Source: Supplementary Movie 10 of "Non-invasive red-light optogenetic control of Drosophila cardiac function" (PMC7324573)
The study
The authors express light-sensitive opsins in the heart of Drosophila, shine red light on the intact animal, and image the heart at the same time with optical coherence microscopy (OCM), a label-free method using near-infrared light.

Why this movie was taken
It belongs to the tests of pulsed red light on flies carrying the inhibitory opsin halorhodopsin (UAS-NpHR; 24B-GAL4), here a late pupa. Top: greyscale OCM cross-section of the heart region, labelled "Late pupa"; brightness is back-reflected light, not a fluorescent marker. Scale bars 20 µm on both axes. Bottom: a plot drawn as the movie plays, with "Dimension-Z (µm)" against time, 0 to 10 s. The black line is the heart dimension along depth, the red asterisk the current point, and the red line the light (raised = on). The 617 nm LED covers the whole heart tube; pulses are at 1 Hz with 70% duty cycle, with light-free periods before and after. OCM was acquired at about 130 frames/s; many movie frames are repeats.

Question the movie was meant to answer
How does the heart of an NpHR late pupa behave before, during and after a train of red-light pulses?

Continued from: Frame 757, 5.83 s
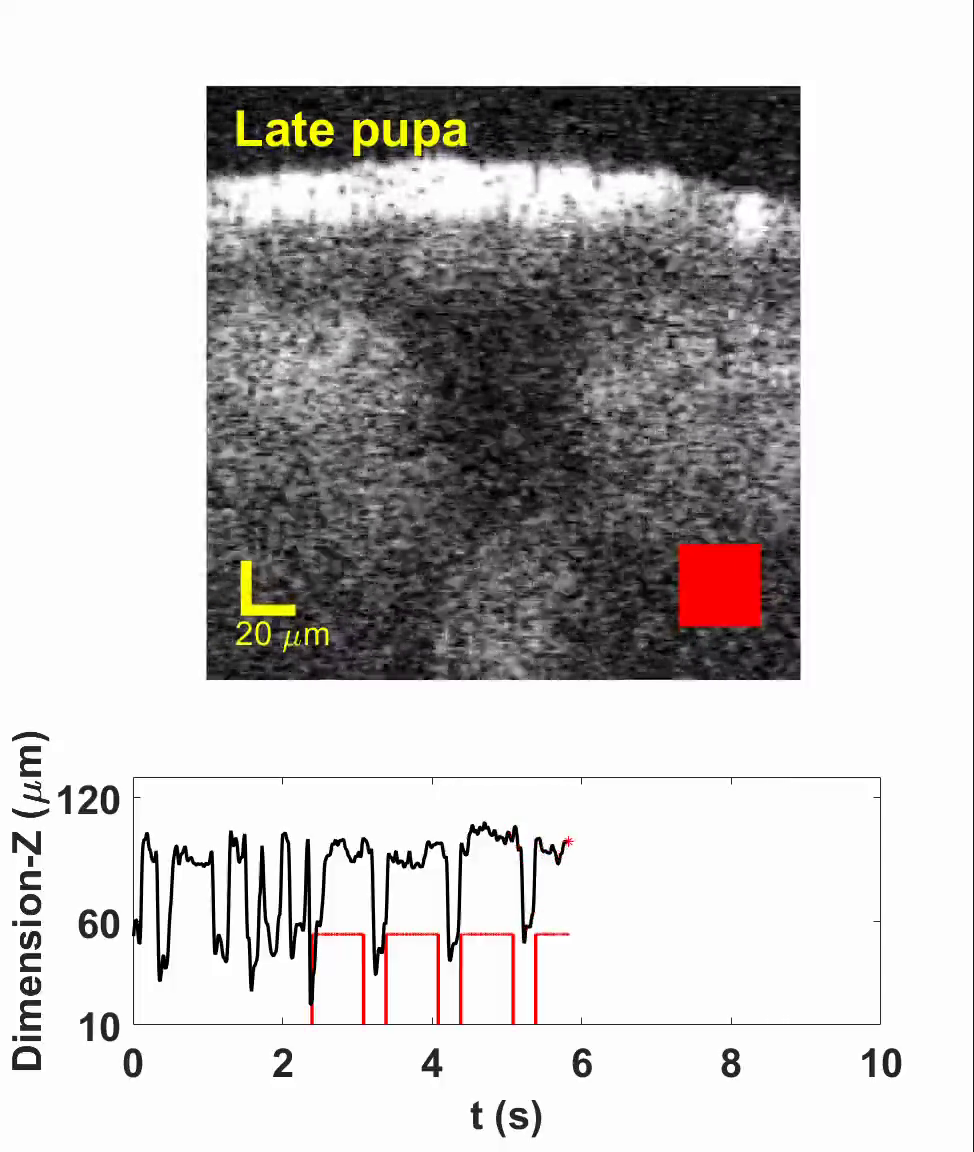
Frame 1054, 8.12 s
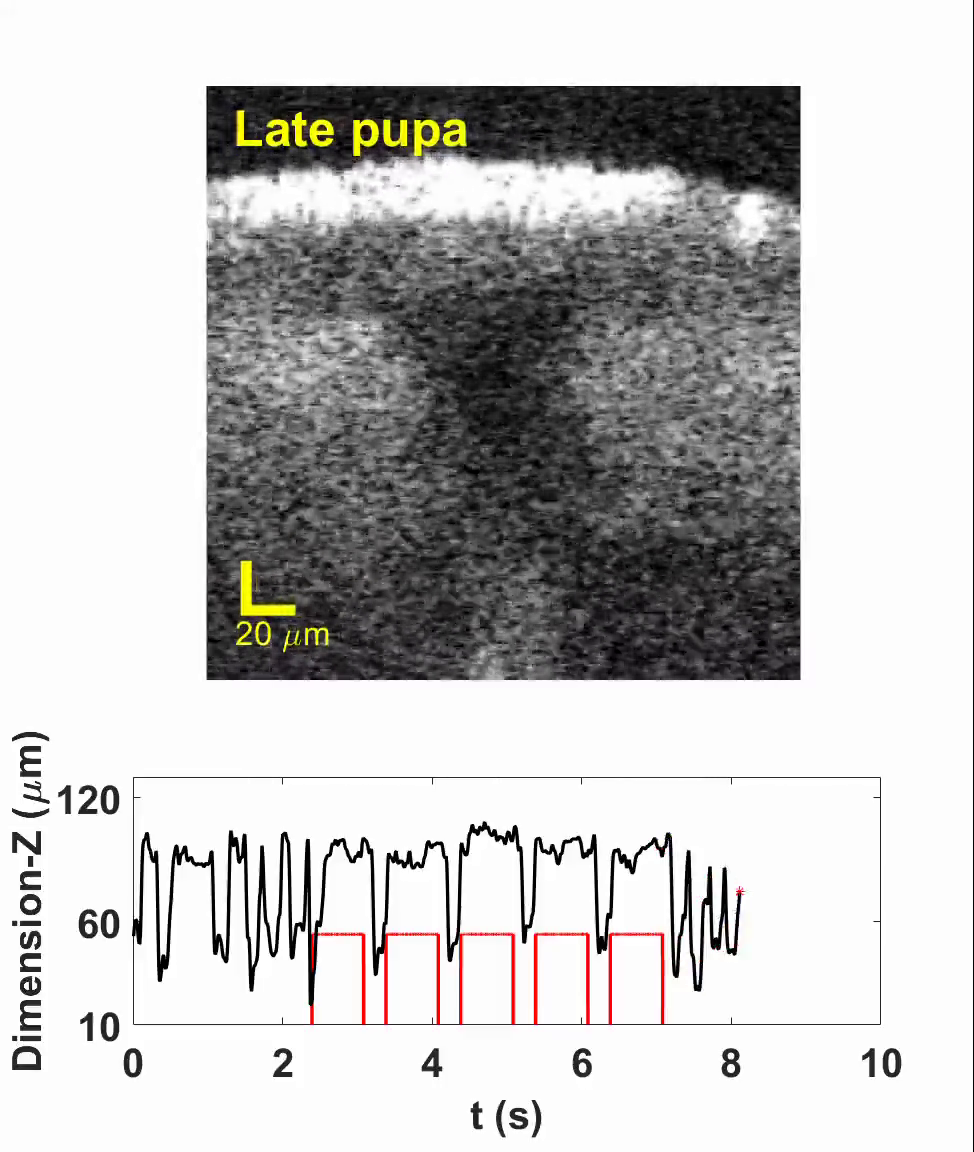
The heart leaves the light's pacing as soon as the pulses stop and beats in a quick, unbroken run. The fourth and fifth pulses leave it filled at about 84 to 103 µm. Light-off brings a contraction to about 45 µm in the fourth gap, and one that starts about 0.1 s after the final pulse and reaches about 34 µm near 7.26 s. Systolic size therefore falls again, so the hint of progressively weaker emptying does not hold up.

No sixth pulse comes near 7.38 s, yet the tube reopens on the same schedule, about 0.2 s after that contraction began, so the refilling seen around earlier light-ons did not need the light. It then contracts again almost at once, to about 27 µm, as expected if NpHR had been suppressing that second beat. Contractions follow about every 0.2 to 0.3 s, near 4 per second. The baseline averaged about 2.4 with its pause but about 3.5 in its last second, so any true speed-up is modest.

Diastolic holds vanish and peaks drop to about 85 µm, probably because refilling is cut short. Rebound excitability is possible: hyperpolarization may have restored inactivated calcium channels, or pumped-in chloride may now favor depolarization. An ordinary fast stretch of this irregular heart would look similar. The current reopening, near 75 µm, continues this run.

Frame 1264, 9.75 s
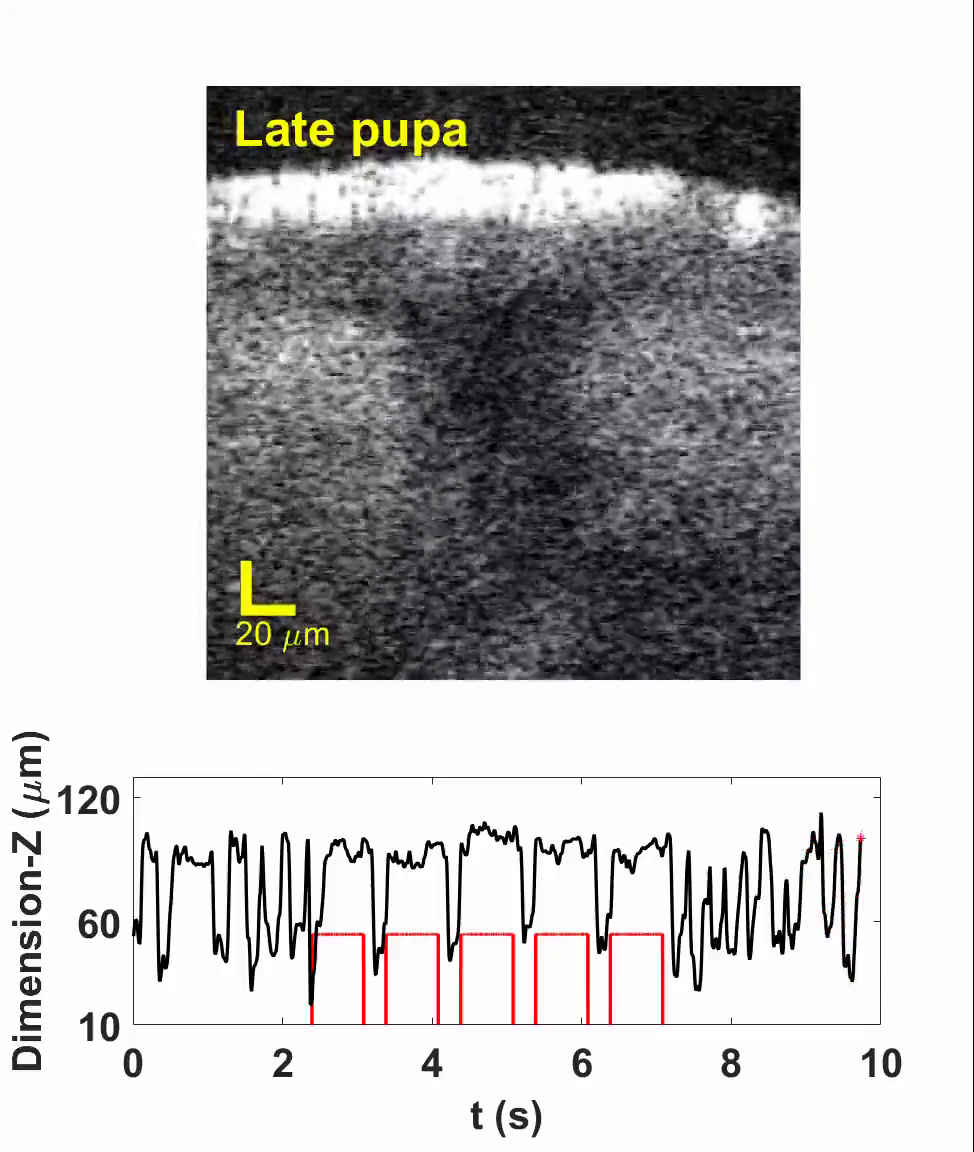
The heart keeps beating without light, and its fast post-pulse run is loosening into slower, mostly fuller but still uneven beats. Contractions begin near 8.2, 8.55, 8.75, 9.2 and 9.5 s, about 3 per second against roughly 4 just after the pulses, which puts the rate back inside the baseline range. Diastole is lengthening again: the tube stays filled for about 0.25 s around 9.1 s. Most peaks recover to 100 µm or more, briefly about 111 µm, though one hurried opening stops near 79 µm, and the last contraction reaches about 32 µm before reopening to about 100 µm.

Large strokes so soon after five silent pulses suggest that calcium handling and the contractile machinery remain intact, so NpHR's block looks reversible. The slowing would fit fading rebound excitability, perhaps as chloride and calcium channel states re-equilibrate. Because the baseline also mixed quick and slow intervals, though, ordinary pacemaker variability could explain the whole change, and under 3 s of recovery cannot establish a full return.

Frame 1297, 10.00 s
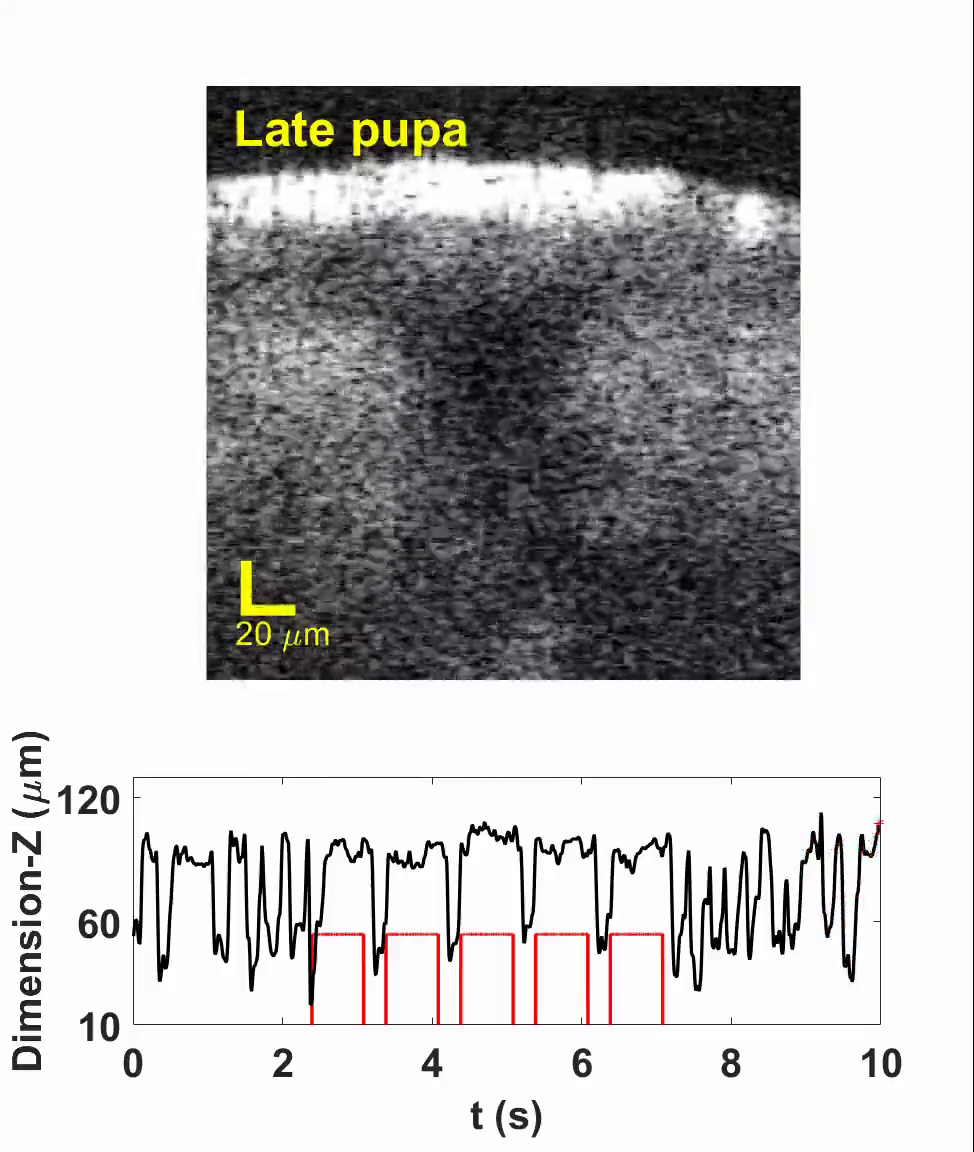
The heart ends the record resting in diastole, holding open without light for the second time since the pulses stopped. After reopening near 9.7 s, its depth dimension eases from about 100 to 92 µm, then creeps up to about 107 µm. The dark zone stays open and the flanking tissue goes still, as it did in the early pause, which supports a true mechanical rest. A dip this small resembles the ripples of earlier diastoles, so it isn't a beat. The late rise could be further filling or uncertainty in tracing the wall.

This hold has lasted about 0.3 s, little more than the 0.25 s near 9.1 s. Together they show that the unbroken fast run is over, and a rest this long falls within the irregular baseline. The pacemaker probably again takes longer to reach threshold.

Overall, an uneven rhythm became five light-locked rests with one beat per gap, then ran fast for about a second and eased back into the baseline range. That supports reversible NpHR silencing, although opsin-free controls and longer recovery would be needed to tell a rebound from ordinary irregularity.

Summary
The fly heart is a myogenic muscular tube: pacemaker depolarization triggers calcium-driven contraction, then calcium removal, elastic recoil and probably alary muscle pull refill it. In the dark, this late-pupal heart beat unevenly, with a spontaneous diastolic rest from about 0.5 to 1.05 s and otherwise about 3 beats per second, or about 2.4 averaged over both. A contraction was under way when the first pulse began near 2.38 s, yet the tube refilled under light.

Through five 0.7 s pulses, up to about 7.09 s, the heart stayed filled at about 84 to 107 µm once it had reopened. It contracted about 0.1 s after each light-off, so beats came about 1 s apart. This fits NpHR's chloride current blocking new excitation while leaving relaxation intact; the reopening after the last pulse kept the same timing with no light. The flanking tissue supports the trace: its speckle is as steady in the pulses as in the unlit pause and churns during each beat, so the rest is mechanical. After 7.1 s the heart beat at about 4 per second for a second, slowed to about 3 with mostly fuller strokes, and was resting at 10 s.

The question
The movie answers clearly for this animal's behavior and partly for its cause. Before light, the heart beats irregularly and can pause (0.00 to 2.20 s). During the train, it rests filled in every pulse and beats once in each dark gap (4.72, 5.83 and 8.12 s). Afterwards it resumes without delay, first in a fast run, then back within the baseline range (8.12 to 10.00 s). The authors' caption likewise gives 3.3 beats per second at rest, 1 during the pulses, and a return afterwards; their resting rate matches the pause-free stretches.

Five of five silent pulses make chance pausing unlikely and fit reversible NpHR inhibition. In the study's other NpHR late pupa, beating stops throughout 10 s of light, and in its ReaChR late pupa red pulses drive beats instead, so red light alone is an unlikely cause of arrest. Larval parental lines without the driver also ignored light that stopped NpHR hearts, although hyperpolarization was slight in some recordings (PMC6789470). One animal without a matched opsin-free control still cannot exclude direct light or heating effects, and under 3 s of recovery cannot show a full return to baseline.

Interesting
The first contraction follows each light-off by a similar delay of about 0.1 s. Hyperpolarization may reset the pacemaker to a common starting state. I am confident of the timing, less so of the mechanism. Varying pulse length and intensity while recording membrane voltage would show whether the delay depends on hyperpolarization.

Beating runs fast after the train, with short diastoles and lower peaks. This could be rebound from calcium channels recovering from inactivation, or chloride loading that makes the membrane more excitable. Confidence is low from this animal, because the last second of baseline was nearly as fast, about 3.5 per second. A steadier early pupa in the same study does speed up after such a train, from about 3.1 to 4.2 per second, so a rebound is plausible. Opsin-free controls, repeated trains, calcium-channel mutants and a chloride sensor could separate these causes.

The unlit heart rests for about 0.5 s, then beats in quick succession. Intermittent stops are known in pupal hearts and become rarer as remodeling ends (PMC4565115), so pacemaker timing may still be unstable; failed conduction to this section is the alternative. The pause is clear, but a single example leaves its cause uncertain. Longer unlit recordings across stages, with calcium imaging at several points along the tube, would distinguish the two.

